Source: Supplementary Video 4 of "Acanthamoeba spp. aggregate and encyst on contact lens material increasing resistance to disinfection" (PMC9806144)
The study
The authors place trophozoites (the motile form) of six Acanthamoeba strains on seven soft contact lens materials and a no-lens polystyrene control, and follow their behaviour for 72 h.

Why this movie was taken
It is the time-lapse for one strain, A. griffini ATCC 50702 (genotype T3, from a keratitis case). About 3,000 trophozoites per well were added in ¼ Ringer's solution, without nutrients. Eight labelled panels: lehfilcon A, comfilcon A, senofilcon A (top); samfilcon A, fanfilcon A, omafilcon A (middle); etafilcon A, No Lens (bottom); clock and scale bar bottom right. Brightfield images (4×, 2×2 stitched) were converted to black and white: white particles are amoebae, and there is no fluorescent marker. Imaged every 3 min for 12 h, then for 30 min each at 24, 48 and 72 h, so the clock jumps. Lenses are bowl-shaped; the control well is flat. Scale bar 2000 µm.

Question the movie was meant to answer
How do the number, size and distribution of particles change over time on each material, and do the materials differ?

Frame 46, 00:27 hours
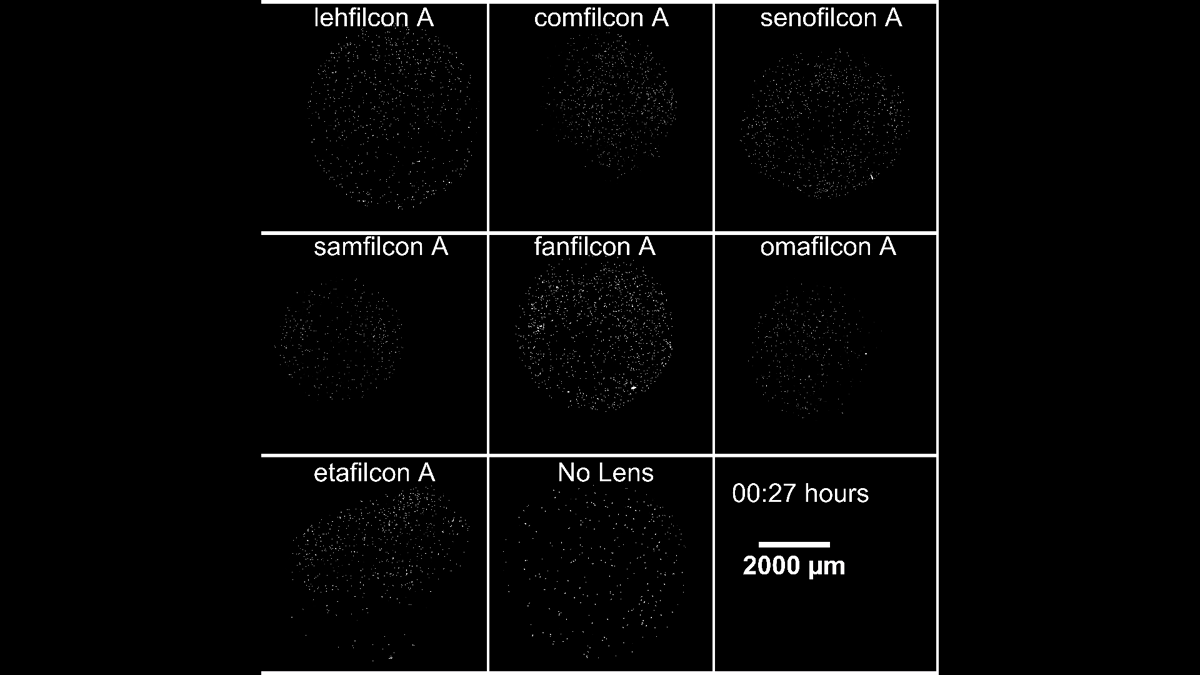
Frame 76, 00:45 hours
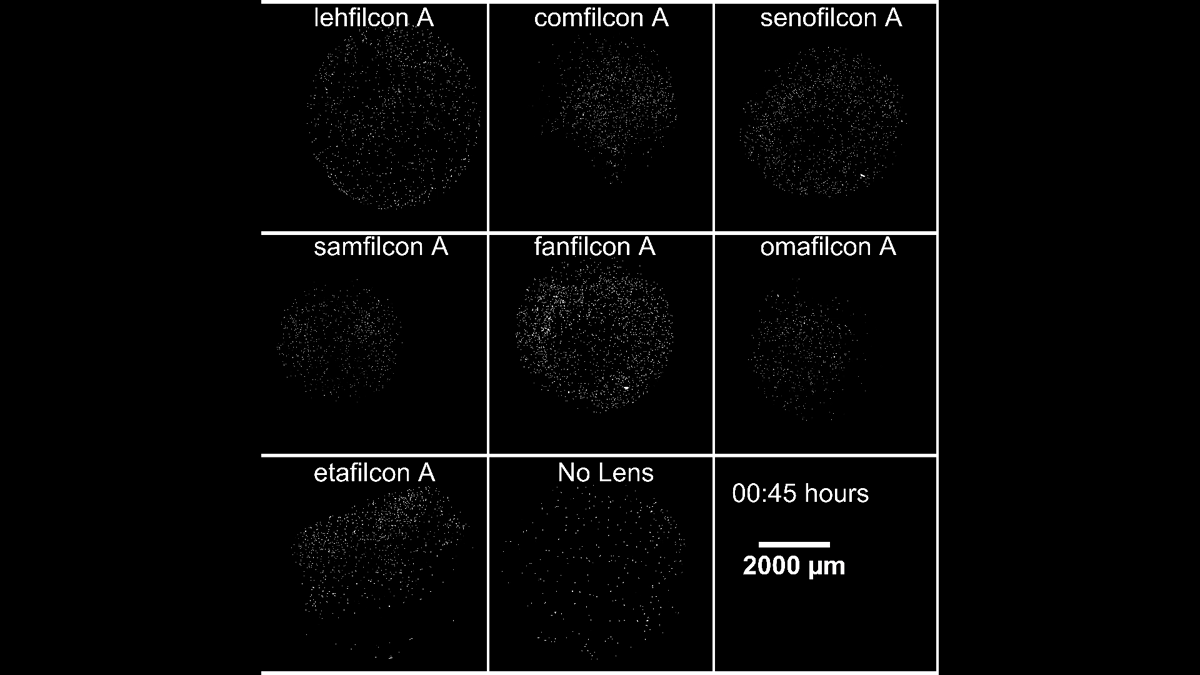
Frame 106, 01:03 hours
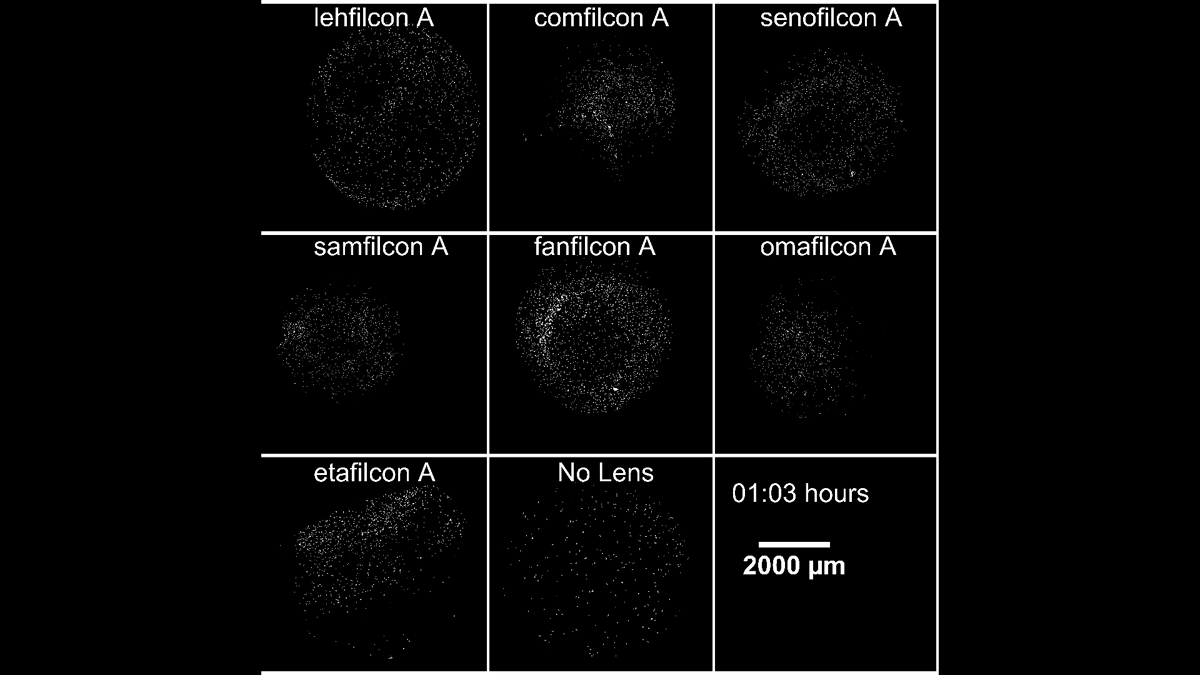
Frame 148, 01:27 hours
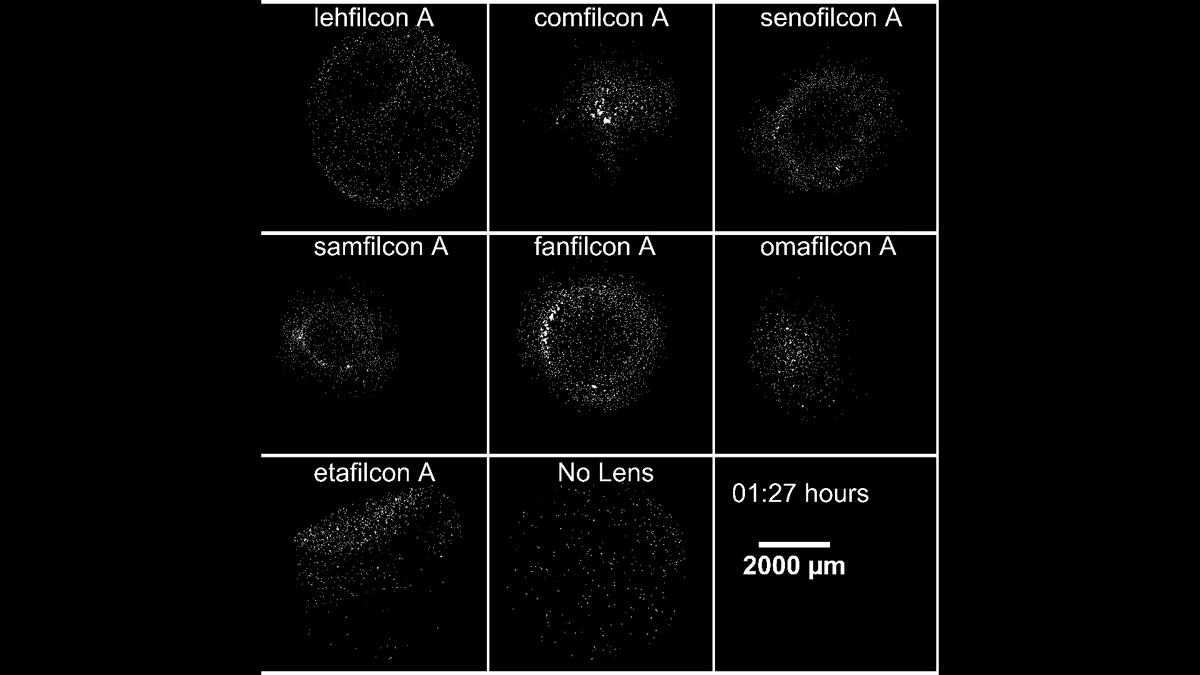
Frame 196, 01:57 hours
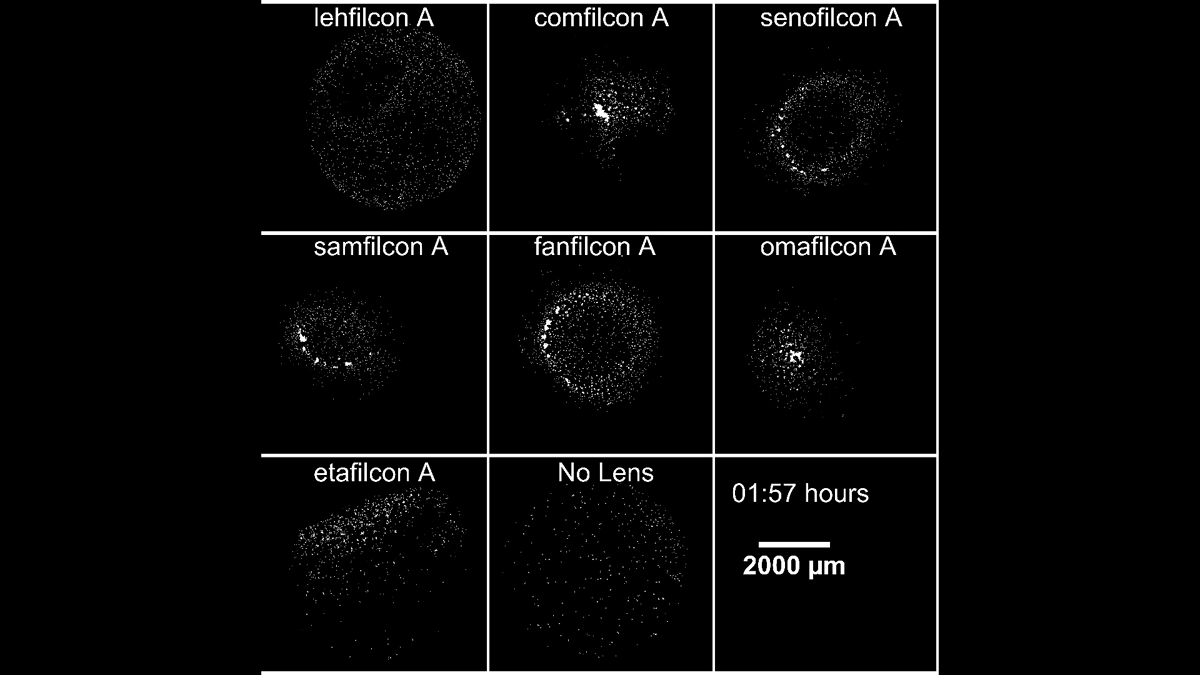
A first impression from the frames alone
The whole cell field draws inward before clumps form, and materials without inward drawing never clump strongly. Seen: between about 00:27 and 01:57 the area occupied by amoebae shrinks on senofilcon A and fanfilcon A, by very roughly a quarter to a third in diameter. Omafilcon A also shrinks, and samfilcon A less clearly. Lehfilcon A and No Lens keep their full circular fields, and etafilcon A keeps a broad one. Strong clumps appear only on lenses where cells first become concentrated. Inference: the deciding step may be whether cells are displaced or move across the surface in the first 90 minutes, with cell-cell adhesion acting only afterwards. Retention on lehfilcon A would then reflect grip on the lens, not weak cell-cell adhesion. Fading detection at steep lens edges could imitate shrinkage.

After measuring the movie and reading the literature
Amoebae drift inward on lenses before they clump
In six movies, 24 of 27 lens wells whose field of amoebae shrank in the first two hours later held clumps, against 3 of 15 wells that did not shrink; but amoebae on the non-clumping lens also drifted inward at first, so gathering goes with clumping without being shown to cause it.

The tests that would settle cause (z-stacks, inert beads, actin-inhibited amoebae, repeat wells) cannot be done from these movies. What follows is association.

Acanthamoebae in a bowl-shaped contact lens do not simply clump where they land. In the A. griffini movie the cell field contracts clearly on five of seven lenses: its radius falls 17-28% by about two hours, against 5% or less on lehfilcon, etafilcon and the flat well. The first reader saw this, overestimated it for two lenses and left out comfilcon.

The contraction is mostly real displacement. On senofilcon, signal leaves the margin and appears further in with no net loss, and linked particles drift inward at about 4-6 µm/min, which a simulated fading edge does not reproduce. The flat wells show no consistent drift.

Across six movies, 24 of 27 lens wells that shrank by 135 minutes clumped, against 3 of 15 that did not. No unshrunk well was strongly clumped at about 3.7 h, which favours the reader. But shrinkage at that time partly includes clumping. Judged at 81 minutes, the counts are 20 of 22 against 7 of 20, and three unshrunk wells clump strongly. Shrinkage came first in 22 of 26 readable wells, but in only two of five in the main movie.

Several measurements oppose gathering as the deciding step. Without lehfilcon and etafilcon the correlation is weak (-0.34, p=0.06; -0.16 at 81 minutes). Local density at one hour does not predict clumping. Etafilcon cells in Video_2 drift inward without clumping. Lehfilcon cells drift inward early in six of six movies, slowing by more than half in four, and in Video_1 crowd at one rim before dispersing. Grip from the outset is therefore unlikely to be the whole story, and weak cell-cell adhesion stays possible.

Crawling versus sliding is unresolved. Clumps lie left of centre in 29 of 30 panels, suggesting a shared tilt, flow, stage motion or other cue and warning against a purely biological reading.

The authors already state that amoebae walk down to the bottom of the bowl, and attribute occasional rings to a wrinkle. Their Figures 1-5 plot count and size, not field radius or drift. Gathering on a concave surface and then forming spheroids is a known kind of behaviour in other cells (abstracts only). What is left is modest: measured drift by lens, its strong but imperfect association with clumping, and its early presence on the non-clumping lens.

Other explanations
A. Margin leaves focus or threshold: unlikely as main cause (0.1-0.15). Signal moves inward without net loss on senofilcon and the fading simulation gives -0.13 µm/min; but no z-stacks, and the full budget was computed for the main movie only.
B. Passive sliding or fluid transport: open (0.35 as a substantial contributor). FOR: clumps at about 7 h lie left of the field centre in 29 of 30 panels with clumps, mean -0.9 mm, implying a shared tilt, flow, stage motion or other cue; panels of one movie may share a plate, so this is fewer than 30 independent cases. AGAINST the simple version: No Lens fields shift right in several movies; median steps are 26-41 µm per 3 min against about 20 in a passive simulation, but low link fractions (0.51-0.86) could cause that.
C. Cell-cell attraction contracts the field: possible contributor (0.2). Drift mostly precedes visible clumps, but in 4 of 26 panels it does not. Outward drift in the centre of main senofilcon (up to +2.3 µm/min) suits lens shape; the authors attribute occasional rings to a wrinkle.
D. Retention on lehfilcon reflects grip from the start, not weak cell-cell adhesion (the reader's reading): weakened by early inward drift in 6 of 6 movies and by crowding without clumps, but not excluded.

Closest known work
PMC9806144 (source, opened): nearest. Same: movement down the bowl, early aggregation, little aggregation on lehfilcon A, de-aggregation of a moved spheroid (stated). Left as new: measured contraction and drift by lens, the 24/27 against 3/15 association, and early inward drift on lehfilcon A in 6 of 6 movies.
PMC12626805 (opened, passages): motility of Acanthamoeba genotypes in plates, including ATCC 50702 as a relatively slow example; no lens gathering in the passages read.
PMC7911817 (opened, passages): disinfection testing; nothing on lens gathering in the passages returned.
PMC10419262 (abstract only, not opened): tumour cells and spheroids drift and fuse on concave agarose microwells; same general kind, different cells.
PMC7787963 (abstract only, not opened): fibroblast motility on low-attachment flat plates linked to aggregation.
Searches 31-33 and 35-37 found no other paper on early radial drift of Acanthamoeba on lenses.

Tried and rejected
Fading as main cause: rejected on signal budget and simulation, with rim arrivals unsimulated. Local density as predictor: no correlation. First mass totals for other movies discarded because borders and labels leaked in; redone with per-movie grids. Crawling versus sliding by step size: inconclusive. The 20-pixel clump cut misses small compact clumps (Video_3 fanfilcon); a 10-pixel cut gives a similar correlation (-0.67 at 135 min). Late outer drift against clumping: rho -0.61 in 42 panels, -0.37 (p=0.04) without lehfilcon and etafilcon; many tests were made without correction.

